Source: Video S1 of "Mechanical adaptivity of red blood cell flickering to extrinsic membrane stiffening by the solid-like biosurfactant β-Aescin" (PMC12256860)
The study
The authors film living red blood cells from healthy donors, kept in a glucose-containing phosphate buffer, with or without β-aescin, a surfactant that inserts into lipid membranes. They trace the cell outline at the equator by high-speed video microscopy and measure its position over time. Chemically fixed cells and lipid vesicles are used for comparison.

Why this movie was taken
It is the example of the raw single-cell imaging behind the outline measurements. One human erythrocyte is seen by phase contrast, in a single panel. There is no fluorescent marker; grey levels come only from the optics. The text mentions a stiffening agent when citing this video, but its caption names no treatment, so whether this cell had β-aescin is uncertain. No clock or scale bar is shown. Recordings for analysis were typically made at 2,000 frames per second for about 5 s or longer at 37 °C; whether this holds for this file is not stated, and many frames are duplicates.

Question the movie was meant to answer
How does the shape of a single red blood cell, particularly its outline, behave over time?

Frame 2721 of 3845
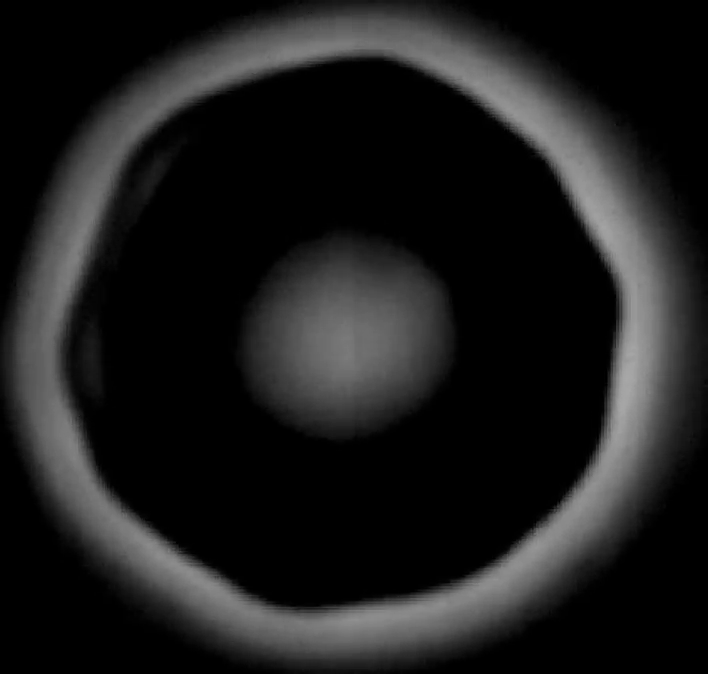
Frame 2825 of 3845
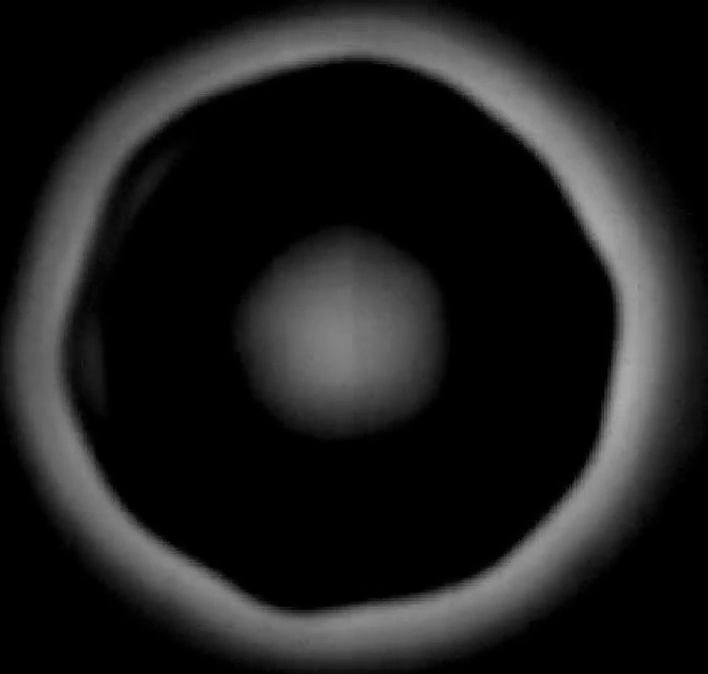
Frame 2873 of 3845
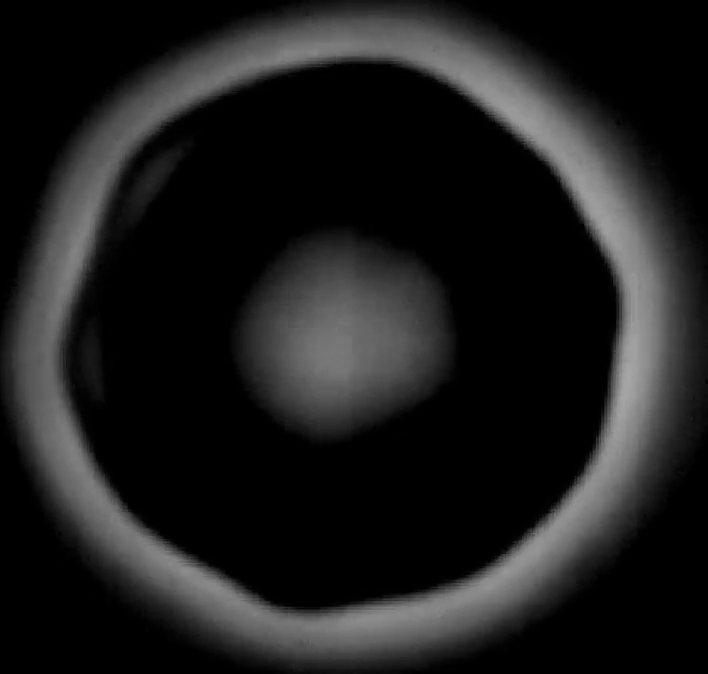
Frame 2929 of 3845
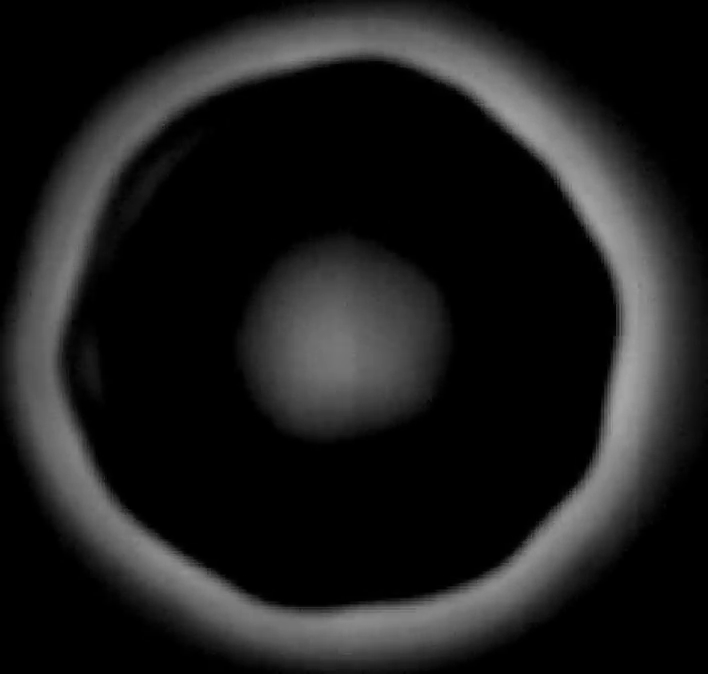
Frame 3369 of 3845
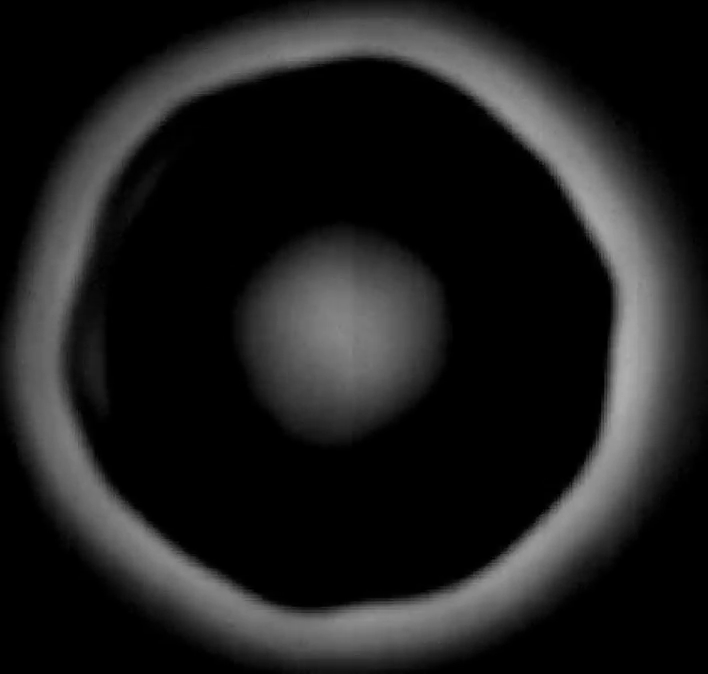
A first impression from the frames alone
One rim stretch slowly settles inward while the opposite dent becomes rare, beneath ongoing flicker. Seen: the stretch near the shoulder is dented intermittently early on (the notes put it at about half of frames), mostly dented after about 2530 and almost always after about 3480. It is indented in the late sheets (3292, 3511, 3621, 3681, 3713, 3841). The dent beside the opposite corner becomes rare after about 2930. Established: thermal flicker is normally analysed as zero-mean fluctuation about a stationary average outline. Inference: the reference shape itself drifts here, and locally, not by swelling or rotation. Candidates are skeletal remodelling, adhesion change, slow uptake of an amphiphile, or light and heat exposure. If one time-averaged outline is subtracted, such drift would enter the low modes and could be misread as softness.

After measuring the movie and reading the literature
Red cell's rim slowly dents in one place
In the single film of one flickering human red blood cell, one short stretch of the rim slowly caves in by a few hundredths of a micrometre, but slow wandering of other stretches means one short film cannot tell whether the cell's resting shape changed or its ordinary slow flicker had not yet averaged out.

What could not be tested comes first: this is one cell in the paper's only movie, with no clock, uncertain treatment and no control film. Skeletal remodelling, adhesion and drug uptake are therefore untested as causes.

A red cell's rim flickers continuously, and the usual analysis treats this as jitter about one fixed outline. The first reader thought one stretch drifts inward beneath the jitter. I traced the rim at 720 angles in 550 decoded frames.

The main observation holds. At the upper right, between two lasting corners, the rim moves about 2.6 px inward relative to the corner-to-corner chord, some 35 nm if the radius is 3.6 um. Its centre is concave in 58% of frames before 2530, 85% to 3480 and 98% afterwards. The opposite dent falls from 70% to 36% of frames after 2930: less common, not rare, and not clearly beyond flicker.

It is not swelling or rigid motion. Area is constant to 0.2%; rotation, scaling and shift explain 0.5% of the pattern. Three fixed thresholds give the same trend, and both halo edges move together without a change of width. Raw intensity shows it untraced. Halo brightness does co-vary with displacement, so slight uneven focus is not fully excluded.

The interpretation is undecided. The rim wanders slowly in many places, and its power rises to the lowest frequency resolved. If slow flicker stopped at 100 or 200 kept frames, no simulation matches. If the same power law continues, a trend this strong appears somewhere on the rim in 22% of simulations, or 94% with a steeper fit. Against that, simulations fitted to this stretch alone never matched its chord depth or its curvature at 330 degrees (0 of 2000), though those at 335 degrees did in 3-11%. The local test is too liberal, and the place was chosen by eye. Across the rim, 16 of 72 angles pass nominal p<0.05, where pure power-law noise gives 9-15%. I favour slow pink flicker at about 55%, with a real local shape change at about a third.

The source paper reports pink low-frequency flicker yet calls the motion stationary; its own treated-cell trace wanders over five seconds. None of its six figures follows a stretch of rim over time.

The methodological warning has limited substance: a sliding mean removes 15% of local variance overall and about 40% at a few places, not chiefly in the lowest modes, and some of that is genuine flicker. A much longer recording with fixed cells alongside would decide: pink flicker should wander back, remodelling need not.

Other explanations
1. Genuine slow change of the local resting shape (skeletal remodelling, or adhesion creep beside a corner): about 33%. For: steady over most of the film, and 0 of 2000 local surrogates match chord depth or curvature at 330 deg. Against: whole-rim look-elsewhere p 0.22-0.94, liberal local test, one cell, no clock. PMC5324053 reports shape recovery of about 10 s after minutes of confinement, so such times are possible, but this cell was not reported as loaded. Which mechanism is untested.
2. Progressive aescin uptake or light/heat damage: about 6%. For: the text cites the video for a cell under a stiffening agent; the treated cell in Fig 5A is polygonal. Against: caption names no treatment; area and mean radius do not trend monotonically; shifts have both signs. Untested.
3. Stage drift, focus drift or tilt, or pixel-locking of an enlarged image: about 5%. For: fine periodic ripple in radius SD and halo brightness co-varying with displacement (r -0.71). Against: stage and focus proxies explain under 10% of the shift, rigid motion 0.5% of the pattern; both halo edges move together with no width change; raw intensity shows it.
4. Splice, loop or repeated block: under 1%. Closest frame pairs are mostly neighbours; difference generally rises with lag.

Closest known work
Nearest opened: PMC12256860 (source). Same: equatorial flicker with pink low-frequency power. Different: treats it as stationary, gives no history of any stretch. Left as new: a measured, non-rigid, local inward trend at one stretch of this one cell, cause unknown.
- PMC12915208 (opened in passages): contour tracking with centre-of-mass and rotation removal; passages found describe only rigid drift.
- PMC5324053 (opened in passages): shape recovery of about 0.1-1 s or about 10 s, the slow one read as global skeletal remodelling; imposed deformation, not spontaneous or local.
- PMC6283589 (opened in passages): contour segmentation precision and pixel artefacts; measurement only.
- PMC6692299 (opened in passages): flicker spectroscopy of contours; no local drift in the passages read.
- PMC3416845, PMC7844050: abstracts only.
Seven searches found no paper describing this drift; they cover titles and abstracts only.

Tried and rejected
Rejected: rigid drift, rotation, swelling, whole-field focus change, threshold choice, splice or loop, and pure short-memory flicker. Not usable: sagitta of the 105-147 deg chord for the opposite dent (no trend, rho 0.15), as the dent lies at the corner's flank. Not relied on: block-based z values (-4.8 at 335 deg, -4.1 at 330 deg), which assume short memory; nominal local p values without calibration; fits for 119 deg, whose exponents are unstable (0.08 to 4.12). The cell's treatment could not be settled from Fig 5A. The frame interval could not be recovered, so nothing is given in seconds.

